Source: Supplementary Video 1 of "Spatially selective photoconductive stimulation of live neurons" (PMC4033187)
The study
The authors develop a way to stimulate live cultured neurons on silicon using laser light plus voltage pulses on an inverted confocal microscope, and compare it with conventional electrical field stimulation.

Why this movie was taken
From file order and text it is most likely the field-stimulation comparison on a glass-bottom dish; the frames carry no label confirming this. Rat cortical neurons (E18, 12-15 days in culture) were loaded with the calcium dye Fluo-4 (brighter when calcium rises). The view is zoomed onto one cell body. Colours are a rainbow intensity scale, not separate markers. Field stimulation used two parallel platinum wires, with a 5 s train at 1, 5 or 10 Hz; the rate here is not stated (the matching figure images are 1 Hz). Stimulation was switched on by hand, so its onset in the movie is unknown. Frames are about 34 ms apart; the printed clock runs 0 to 8997 ms. Scale bar probably 10 µm, as in the matching figure.

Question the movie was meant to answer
Does Fluo-4 signal in the cell body change during the recording, and if so, when, where and with what time pattern?

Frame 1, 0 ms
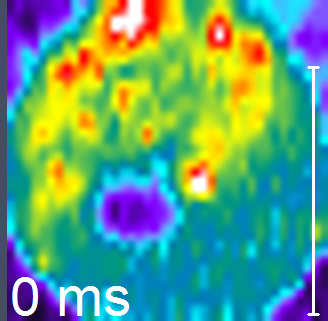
This is the cell body of a cultured rat cortical neuron loaded with Fluo-4, which brightens as it binds calcium. At rest, neurons hold free cytosolic calcium near 100 nM, some ten-thousand-fold below the outside, using pumps and exchangers in the plasma membrane plus uptake into the ER. When a field pulse depolarizes the membrane enough to fire an action potential, voltage-gated calcium channels open for milliseconds. Calcium enters, sometimes boosted by ER release, and is cleared over hundreds of milliseconds to seconds. The experiment asks whether the soma produces such rises, and whether they follow the pulses.

The neuron is probably at rest, though one frame cannot establish a baseline. Most of the soma gives low to intermediate signal, well above the surroundings. The brightest patches lie at one edge, perhaps where a process leaves, and in small spots through the same half. These are probably dye trapped in organelles or thicker, dye-rich cytoplasm rather than active calcium entry, since Fluo-4 brightness also depends on dye amount. The smoother, dimmer half may include the nucleus. The roughly 3 µm dark oval excludes dye: a nucleolus or a vacuole could each explain it. A real calcium response should raise signal above this fixed pattern.

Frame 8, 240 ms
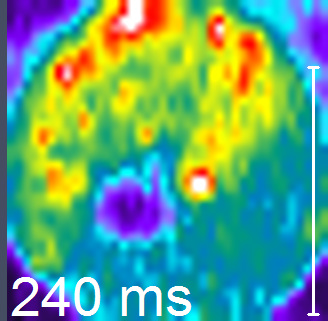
The neuron holds its somatic calcium steady over these 240 ms, which strengthens the reading that it is at rest, with leak and slow entry balanced by extrusion and uptake. Fluo-4 signal shows no sustained rise across the soma, at its rim or in the dim half; it only flickers from frame to frame, as expected from noise in so few pixels. A somatic calcium rise after an action potential usually develops within tens of milliseconds and decays over hundreds, so a sizeable one should have shown here. Stimulation may not have begun, or any pulse may have failed to evoke a detectable response.

The main bright patches keep their positions, which favours dye-rich structures over brief local calcium release, although those already at the top of the scale could hide a further increase. The dye-poor oval also persists, its ragged outline varying no more than the flicker, so it still looks like a fixed structure.

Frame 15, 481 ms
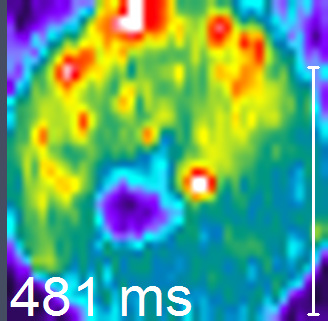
The neuron still holds its somatic calcium at rest. Across nearly half a second of recording, Fluo-4 signal shows no rise that spreads through the cytoplasm or outlasts the frame-to-frame flicker. A small strip of cytoplasm near the cell margin, beside the dye-poor oval, brightens and dims slightly, but irregularly and without spreading, so it gives no good evidence of local calcium release.

The quiet stretch also constrains the stimulus. A 5 or 10 Hz train already running would have delivered at least two pulses by now, whereas a 1 Hz train could still be between pulses. Either stimulation has not started, no pulse has yet fallen in this window, or pulses are not opening enough calcium channels to be detected here.

The compact bright spot next to the oval stays in place, as expected for an organelle or dye deposit that is not being carried by fast transport, which could have moved it about half a micrometre in this time.

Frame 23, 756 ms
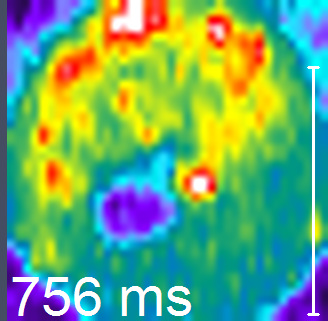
The neuron's somatic calcium has begun to rise. Fluo-4 signal starts up between about 515 and 549 ms, peaks near 620 ms, and by 756 ms has only begun to slip back. The rise is small, a few percent of the displayed signal, but several times the earlier flicker. It spans both halves, and in the dim half much of the lowest-signal area disappears, so it is a cell-wide change rather than release at one site.

A rise completed within about 100 ms, with a slower fall, is what brief calcium entry through voltage-gated channels around the soma should give after an action potential; ER release might add to it. If the dim half contains nucleus, calcium could reach it through nuclear pores: in cultured hippocampal neurons calcium crosses the nuclear envelope without a detectable barrier (PMC1950097). One rise cannot show a stimulus rate, or tell an evoked spike from a spontaneous one.

The surroundings brighten at the same moment, so neighbouring processes may have responded together, or their out-of-focus light may add to the cell's. The cell and its compact spot do not shift visibly, which argues against a large focus change. The patch near the margin fluctuates too irregularly to mark a release site.

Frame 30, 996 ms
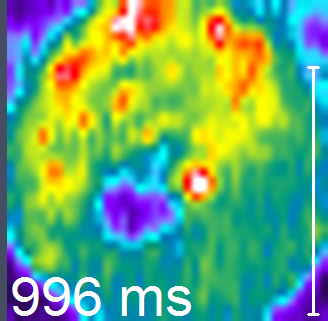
The neuron is now clearing part of the calcium that entered near 550 ms. From 756 to 996 ms, Fluo-4 signal in the brighter cytoplasm falls to about half its gain, as expected when buffers, pumps and exchangers take over after the channels close. The dim half does not follow: it stays as high as at 756 ms. Slower clearance there would fit a region away from the plasma membrane, perhaps the nucleus, though dye and colour-scale differences could exaggerate the contrast.

A quick rise followed by a fall over a few hundred milliseconds strengthens the reading of a brief calcium entry, probably from one or a few action potentials, and makes a lasting change of focus a poorer explanation. The patch near the margin splits, merges and fades without spreading, so it still gives no evidence of a release site.

A 5 or 10 Hz train would have placed at least one more pulse in this interval, yet no new stepwise rise appears. Either such a train is not running or its pulses are not evoking detectable entry. A 1 Hz train remains possible, and would predict another rise near 1.55 s.

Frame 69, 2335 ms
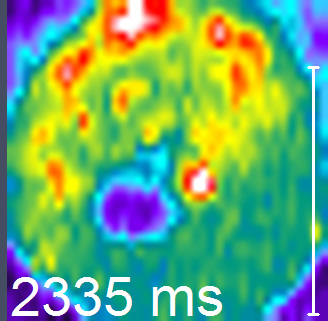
The neuron lets in calcium a second time, then clears most of the new load. Fluo-4 signal is level until about 1545 ms, jumps across the soma by 1580 ms, stays high to about 1720 ms, and falls back by 2335 ms close to where it stood before the jump. The size resembles the rise near 550 ms, again a few percent of the displayed signal, and it comes about 1.0 s after it.

Two similar rises one second apart point to a 1 Hz drive, probably one pulse producing one brief opening of voltage-gated calcium channels; a spontaneous rhythm cannot be excluded from two events. Trains at 5 or 10 Hz that evoke a response with every pulse are ruled out, because no further rises fall between.

The brighter cytoplasm recovers nearly all of its second gain, whereas the dim half keeps about half and now stands well above its starting level. Calcium is therefore lingering, or being cleared more slowly, in the deeper and possibly nuclear region. The patch near the margin changes shape without growing into a wave.

The compact spot has stayed in place for over 2 s, when fast transport could have carried it 1 to 2 µm. It is probably an anchored or paused organelle, or a dye deposit.

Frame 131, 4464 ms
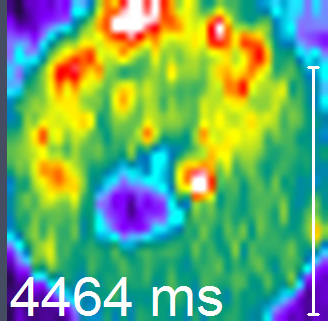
The neuron produces two more brief calcium rises in this interval, so the one-second rhythm continues. Fluo-4 signal jumps between 2541 and 2576 ms, and again between 3536 and 3571 ms, each time across the whole soma, and the second climbs to a peak near 3640 ms. Each onset comes about 1.0 s after the one before.

Four rises at this spacing make chance flicker or a focus shift very unlikely and fit a 1 Hz pulse train, each pulse opening voltage-gated channels briefly before buffering, pumping and exchange restore calcium. In the brighter cytoplasm the second rise loses about half its height in 300 ms and is essentially gone by 4464 ms. The stimulus itself leaves no mark in the frames, so the link rests on timing.

Recovery is less complete in the dim half, which ends the interval clearly higher than at 2335 ms. There each rise arrives before the last has been cleared, so the signal climbs like a staircase. Field stimulation of cultured hippocampal neurons also gave a slower calcium flux in the nucleus than in submembrane cytoplasm (PMC9795003), which would suit a nucleus here.

If the train continues, the next rise should start near 4.55 s.

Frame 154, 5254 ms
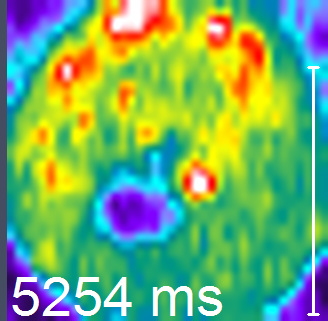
The neuron responds again on schedule: a fifth calcium rise starts between 4532 and 4602 ms, about 1.0 s after the last. Fluo-4 signal lifts through the whole soma, including the strip between the dye-poor oval and the cell margin, stays near its peak from about 4640 to 4710 ms, then declines. By 5254 ms the brighter cytoplasm has lost most of this gain.

The timing match predicted from a 1 Hz train now holds for a fifth event, so pulse-driven firing is the simplest explanation, although no stimulus marker proves it. Each rise is similar in size, which suggests that every pulse lets in a similar amount of calcium and that neither the channels nor the dye response is fading.

The dim half rises too but gives back only part of its gain, and ends the interval well above 4464 ms. Calcium is therefore accumulating modestly in this region from pulse to pulse, while the brighter cytoplasm resets nearly to the same level each time. Clearance lasting about a second, close to the interval between pulses, is enough to produce such build-up even at 1 Hz; high-rate firing is not needed.

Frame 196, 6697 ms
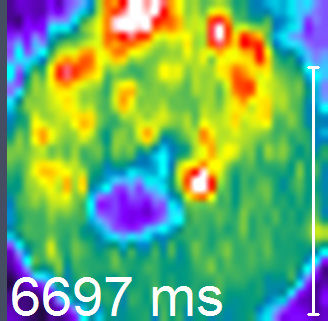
The neuron has a sixth calcium rise and then begins a longer recovery. Fluo-4 signal jumps across the soma between 5563 and 5598 ms, peaks near 5670 ms, and falls smoothly. It loses about half of this rise in some 350 ms and is back to its level before the pulse by about 6400 ms. Brief channel opening followed by buffering and extrusion explains this shape.

The next second brings nothing new: signal keeps falling through 6.5 to 6.7 s, where a seventh rise would have been due. Six rises at one-second spacing, the first near 550 ms and the last near 5.58 s, span 5.0 s. That is the length of the stated train, so stimulation has probably ended rather than the neuron having failed to fire.

Without further entry, clearance can overtake the accumulated load. The dim half reaches its highest level of the recording so far just after the sixth rise, then declines through 6697 ms, but still stands far above its starting value. The brighter cytoplasm is already close to rest. The faster recovery there fits a region nearer the membrane pumps and exchangers.

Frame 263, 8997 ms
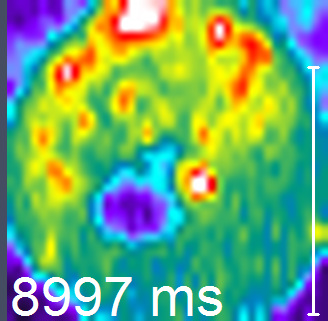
The neuron spends the last two seconds clearing calcium, with no new entry. From 6697 to 8997 ms, Fluo-4 signal drifts down gently and no step appears near 7.6 or 8.6 s, where a continuing 1 Hz train would have placed one. This supports the reading that the train ended with the rise near 5.6 s.

The decline after that rise is roughly exponential, with a time constant near 0.6 s in the brighter cytoplasm and over 1 s in the dim half. Pumps and exchangers at the plasma membrane, and uptake into ER and mitochondria, would produce it. The brighter cytoplasm ends close to rest, but the dim half still lies clearly above its level before the first rise, so recovery there is incomplete. Bleaching could add to the fall but not to the raised end level; slow drift in focus could contribute to that.

Overall, the soma gave six brief calcium rises one second apart, with full or nearly full recovery between them in the bright cytoplasm and modest accumulation in the dim half. One response per pulse is the best explanation, though neither pulses nor spikes were recorded here.

The compact spot stayed put for 9 s, favouring an anchored organelle or dye deposit.

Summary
A neuron holds cytosolic calcium low with pumps and exchangers. Action potentials open voltage-gated channels briefly, and buffering and extrusion then end the rise.

In this soma, Fluo-4 signal was level until about 515 ms. It then rose six times, with onsets near 0.55, 1.55, 2.55, 3.55, 4.55 and 5.58 s. Each rise took about 35 to 100 ms, covered the whole soma, and declined over the next several hundred milliseconds. No rise followed near 6.6, 7.6 or 8.6 s.

The brighter cytoplasm lost most of each gain before the next rise. The dim half recovered more slowly, so its signal climbed in steps to a maximum near 5.7 s and was still above its starting level at 9 s. The oval and compact spot persisted throughout.

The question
Yes: somatic Fluo-4 signal changes, in a clear 1 Hz pattern. Six small rises, each a few percent of the displayed signal, begin about 0.55 s into the recording and span 5.0 s. Recovery follows, with a time constant near 0.9 s for the soma as a whole. Single frames hide this because pixel flicker is as large as the response; it is clear once the soma is averaged.

The spacing and duration match a 5 s train at 1 Hz. Cells in the study's three companion movies also show six rises about one second apart, starting near 0.55 to 0.65 s, and larger. The frames carry no stimulus marker, so the link to pulses is strong but inferred from timing, as is one action potential per pulse. Exact fractional changes cannot be read from a colour scale, and structures already at its top cannot report a rise.

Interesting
1. The dim, smooth half builds up calcium signal from pulse to pulse while the brighter cytoplasm nearly resets. If it contains the nucleus, even 1 Hz firing may raise nuclear calcium, which can influence transcription. In cultured hippocampal neurons calcium passes the nuclear envelope freely (PMC1950097), and nuclear flux during field stimulation is slower than in cytoplasm (PMC9795003). Moderate confidence in the accumulation, low in the identity. Test with a nuclear stain and a nucleus-targeted indicator.

2. Averaged over the six rises, signal at the soma's rim peaks about one frame (34 ms) before that in the interior, and falls sooner. This would fit entry through surface channels followed by inward diffusion. Low confidence: one frame is the time resolution, and light from outside the cell contributes at the rim. Test with fast line scans, calcium-free medium and tetrodotoxin.

3. The surroundings brighten in step with several of the soma's rises. Neighbouring processes may be driven by the same field, or out-of-focus light may spread from nearby cells. Low confidence in choosing between them. Test with a wider field and a calcium-insensitive reference dye.

